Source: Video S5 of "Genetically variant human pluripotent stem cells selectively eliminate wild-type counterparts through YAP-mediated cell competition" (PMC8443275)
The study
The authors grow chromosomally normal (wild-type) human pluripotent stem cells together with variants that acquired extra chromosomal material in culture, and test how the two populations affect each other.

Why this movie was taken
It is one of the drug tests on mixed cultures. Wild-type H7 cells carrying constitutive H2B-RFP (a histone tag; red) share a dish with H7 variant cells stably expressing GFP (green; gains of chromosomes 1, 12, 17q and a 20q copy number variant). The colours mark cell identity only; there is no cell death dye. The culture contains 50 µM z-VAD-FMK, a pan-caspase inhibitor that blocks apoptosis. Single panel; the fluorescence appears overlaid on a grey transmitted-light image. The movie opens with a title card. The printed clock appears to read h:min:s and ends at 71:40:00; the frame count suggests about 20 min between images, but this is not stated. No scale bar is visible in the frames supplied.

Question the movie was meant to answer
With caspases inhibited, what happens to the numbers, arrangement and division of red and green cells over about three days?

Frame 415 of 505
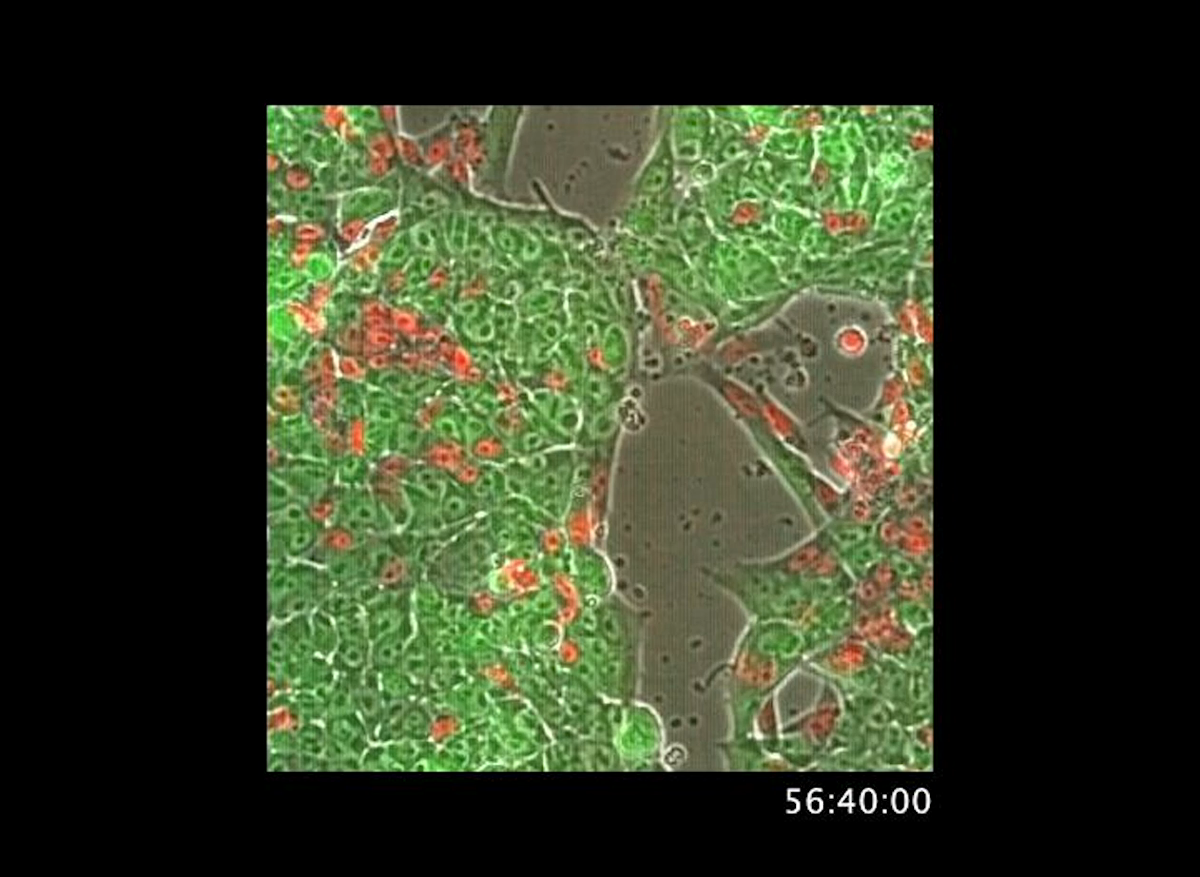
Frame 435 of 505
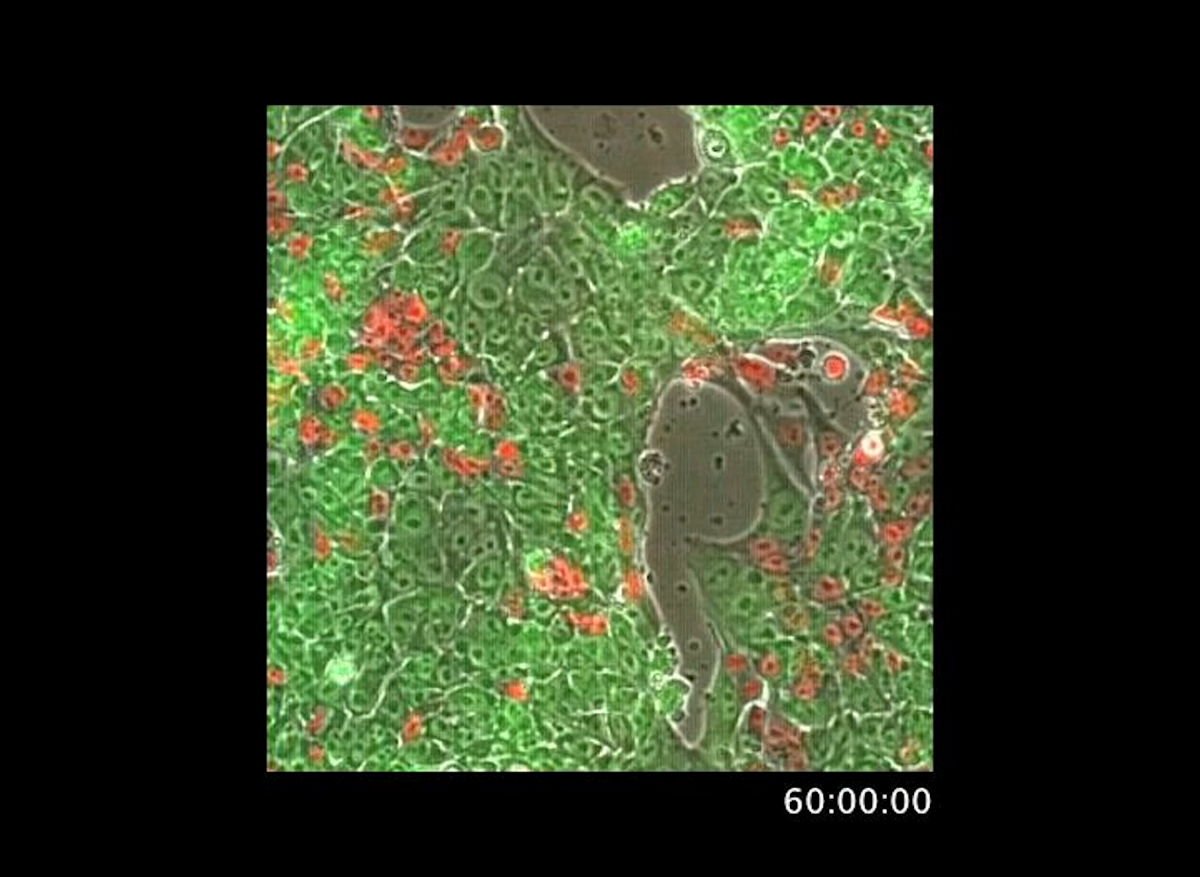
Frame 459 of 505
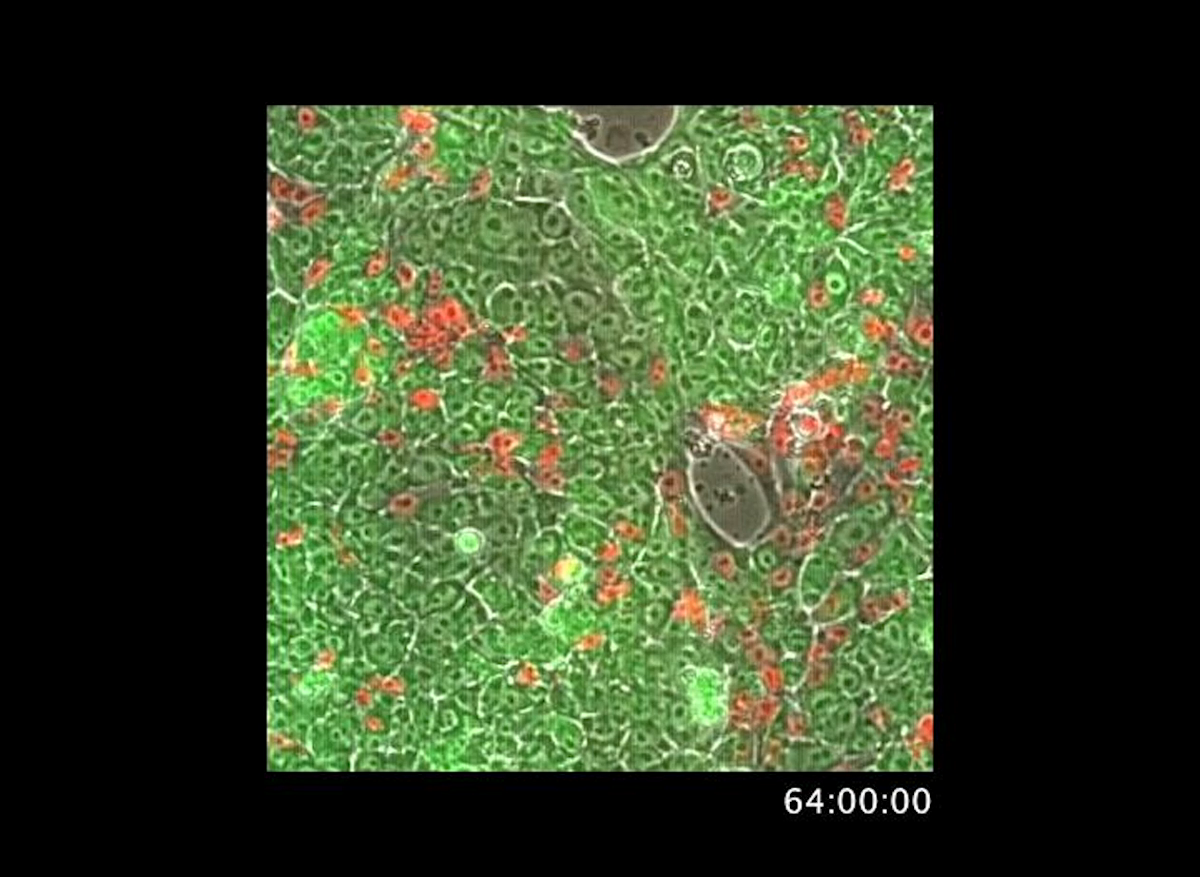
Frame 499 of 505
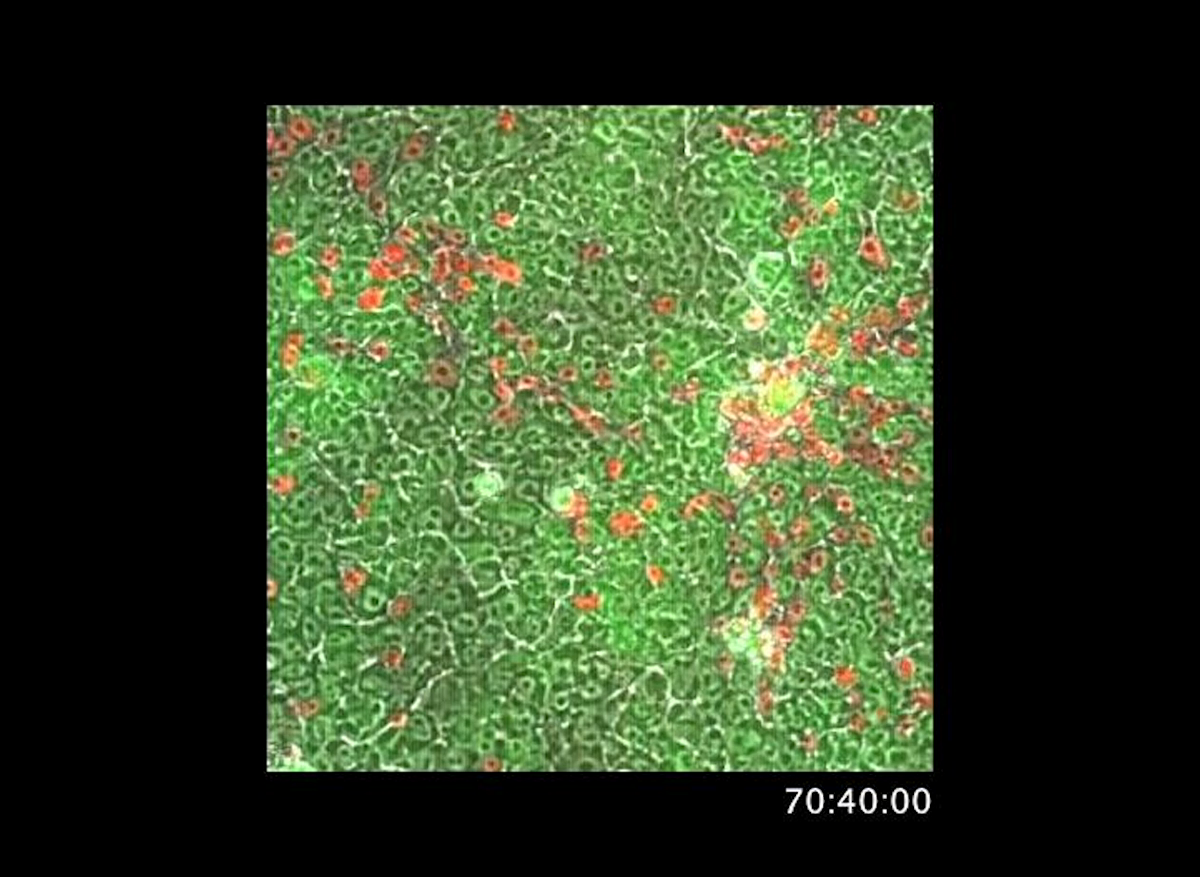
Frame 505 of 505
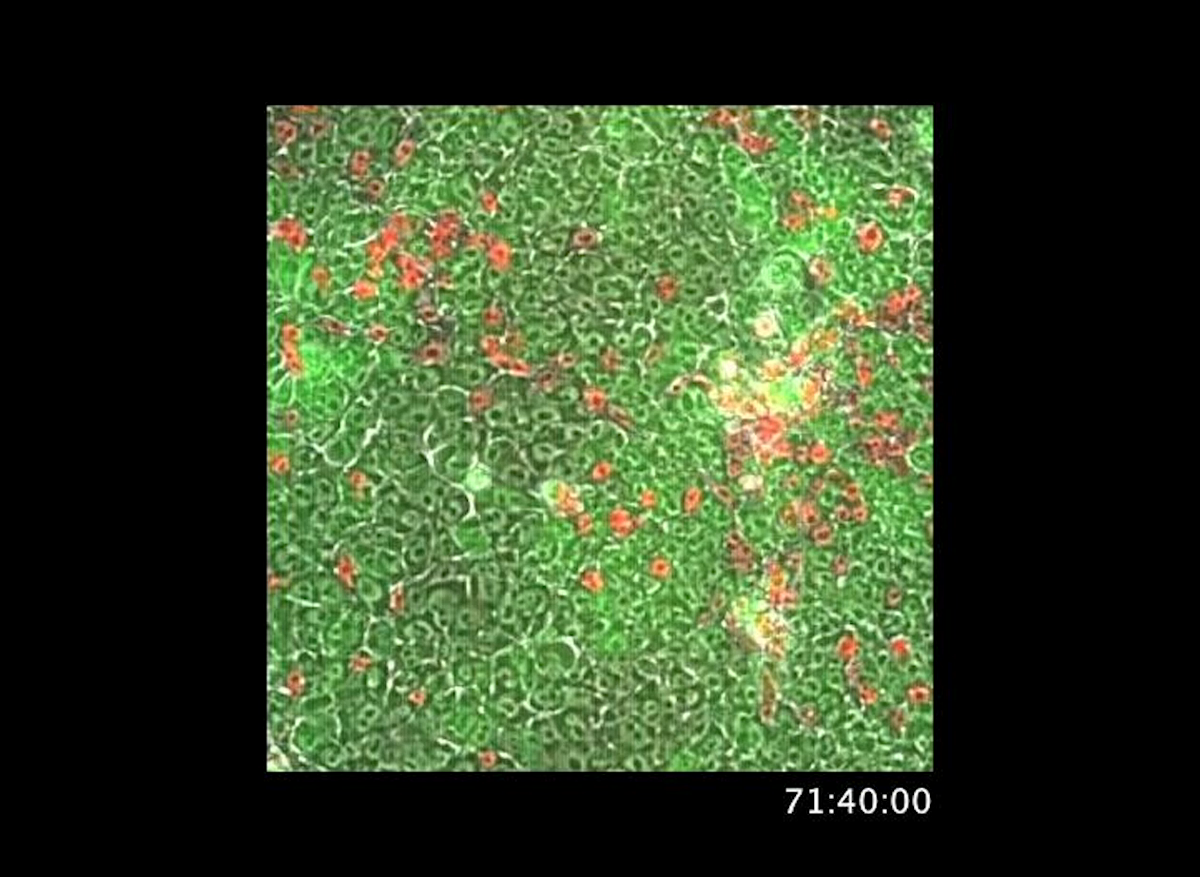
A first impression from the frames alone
Wild-type mitoses nearly stop at confluence while variant cells keep packing more tightly. Seen: H2B-RFP plates are common before 60:00, only about three follow, and none is clear after about 63:30. Wild-type nuclei level off, while variant cells become visibly smaller and more crowded with no free space left in view. Inference: with apoptosis blocked, a second difference may remain, with wild-type proliferation restrained by density more strongly than variant proliferation. That would separate killing from growth restraint as two components of variant dominance. Variant division is inferred from packing because GFP does not mark chromatin.

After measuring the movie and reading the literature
Normal stem cells divide less when crowded
When cell death is blocked in a mixed dish, normal stem cells survive but divide much less as the dish fills with abnormal stem cells, a result the authors already state and show with cell family trees.

What cannot be tested here comes first. Variant GFP does not mark chromatin, no wild-type-only z-VAD movie is supplied, and no medium change is shown. The movie therefore cannot show that wild-type cells are restrained more than variants. A local test also came out against the simple crowding story: among 30 divisions, the dividing nuclei were no closer to open space and no less crowded than other wild-type nuclei 40 min earlier.

What is seen is a real fall in wild-type division. Images are 10 min apart with no repeated frames. A script found 343 candidates, which I scored as shuffled grey strips (21, 22); the 58 plausible ones were rescored in shuffled colour strips (39). I accepted 38: 29 in 2179 nucleus-hours at 12-48 h and 5 in 1144 at 60-72 h, ratio 0.33, p=0.018 (42). Counting doubtful events keeps the fall in colour scoring (0.32) but the first grey scoring gave 0.58, p=0.13 (34). The fall begins before 60:00; 48-60 h and 60-72 h do not differ (4 against 5). Five divisions follow 60:00, three at about 64:30-64:50, so the reader's count and cut-off are low, although none is accepted in the last 6 h (42). Early divisions pasted into late frames were recovered about as often (127/150 against 138/150).

Wild-type nuclei rise from 28 to about 100 by 63-66 h and then level as space closes (13). Variant packing rises about 10% by a crude spot count, and is flat in one region (29).

The authors already report this. Citing this video and Figure S7C, they say z-VAD reduced elimination but wild-type cells stopped proliferating in crowded cultures (16). S7C's 30 trees show about 5 divisions after 60 h by my eye, against roughly 20 in the 12 h before (41), which supports a later, sharper fall than I measured. Wild-type cells mixed with wild-type cells keep branching to 72 h without drug (24). S7B shows the variant/wild-type ratio rising regardless of z-VAD (23). Elsewhere the paper links winner status to growth rate, homeostatic density and YAP (20, 32, 38), and contact inhibition is a standard part of mechanical competition models (31).

Crowding-linked arrest of surviving wild-type cells is my best reading, about 70%; density as cause and YAP as mediator are inferred. A shared slowdown of both lines remains open. Interest as a discovery is low.

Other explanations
1. General slowing of both lines by confluence or used medium: about 30% as a substantial contributor. For: the local-crowding test is null, packing rises only ~10% and is flat in one region (29), variant mitoses unreadable. Against: wild-type cells mixed with wild-type cells keep branching to 72 h in S3B (24), but without z-VAD and perhaps at another density.
2. Missed late divisions in small nuclei under bright green: about 15% for most of the fall. For: in the first scoring, doubtful events rise late and make the fall non-significant (34). Against: colour rescoring with doubtful events keeps it (ratio 0.32, p=0.005), scripted recovery is similar late (29), S7C was tracked by the authors (41).
3. z-VAD or tag toxicity over time: about 10%. S7A separate-culture ratios are unchanged by the drug (23), but a ratio would miss equal slowing.
4. Frame, drift or focus artefact: below 5%; no repeated frames (7) and plates are sharp at 64-65 h (34).

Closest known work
PMC8443275 (source, opened): same movie, same claim, lineage trees. Left as new: only a per-nucleus division rate and a null local-crowding test in one field. PMC8137148 (opened): MDCK/scribble model in which contact inhibition and homeostatic-density difference decide mechanical competition and loser counts stay fairly constant; differs in cell type, death not blocked, same contact-inhibition sensitivity for both types. PMC9325404 (opened): hPSC competition assays; the passages read report no z-VAD arrest. PMC5556068 (abstract only): keratinocytes constrain proliferation of melanoma clusters; different system.

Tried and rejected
A sharp stop at 60:00 in this field (4 against 5 divisions). Local crowding as predictor of which nucleus divides (null). Late blindness of the script as full cause. Bright compact peaks as a mitosis index: they rise late with small bright nuclei. Spectral texture scale as a packing measure: too little change. Video S1 as no-drug control for late mitoses: obscured. The event first scored clear at frame 496 was dropped on colour review.

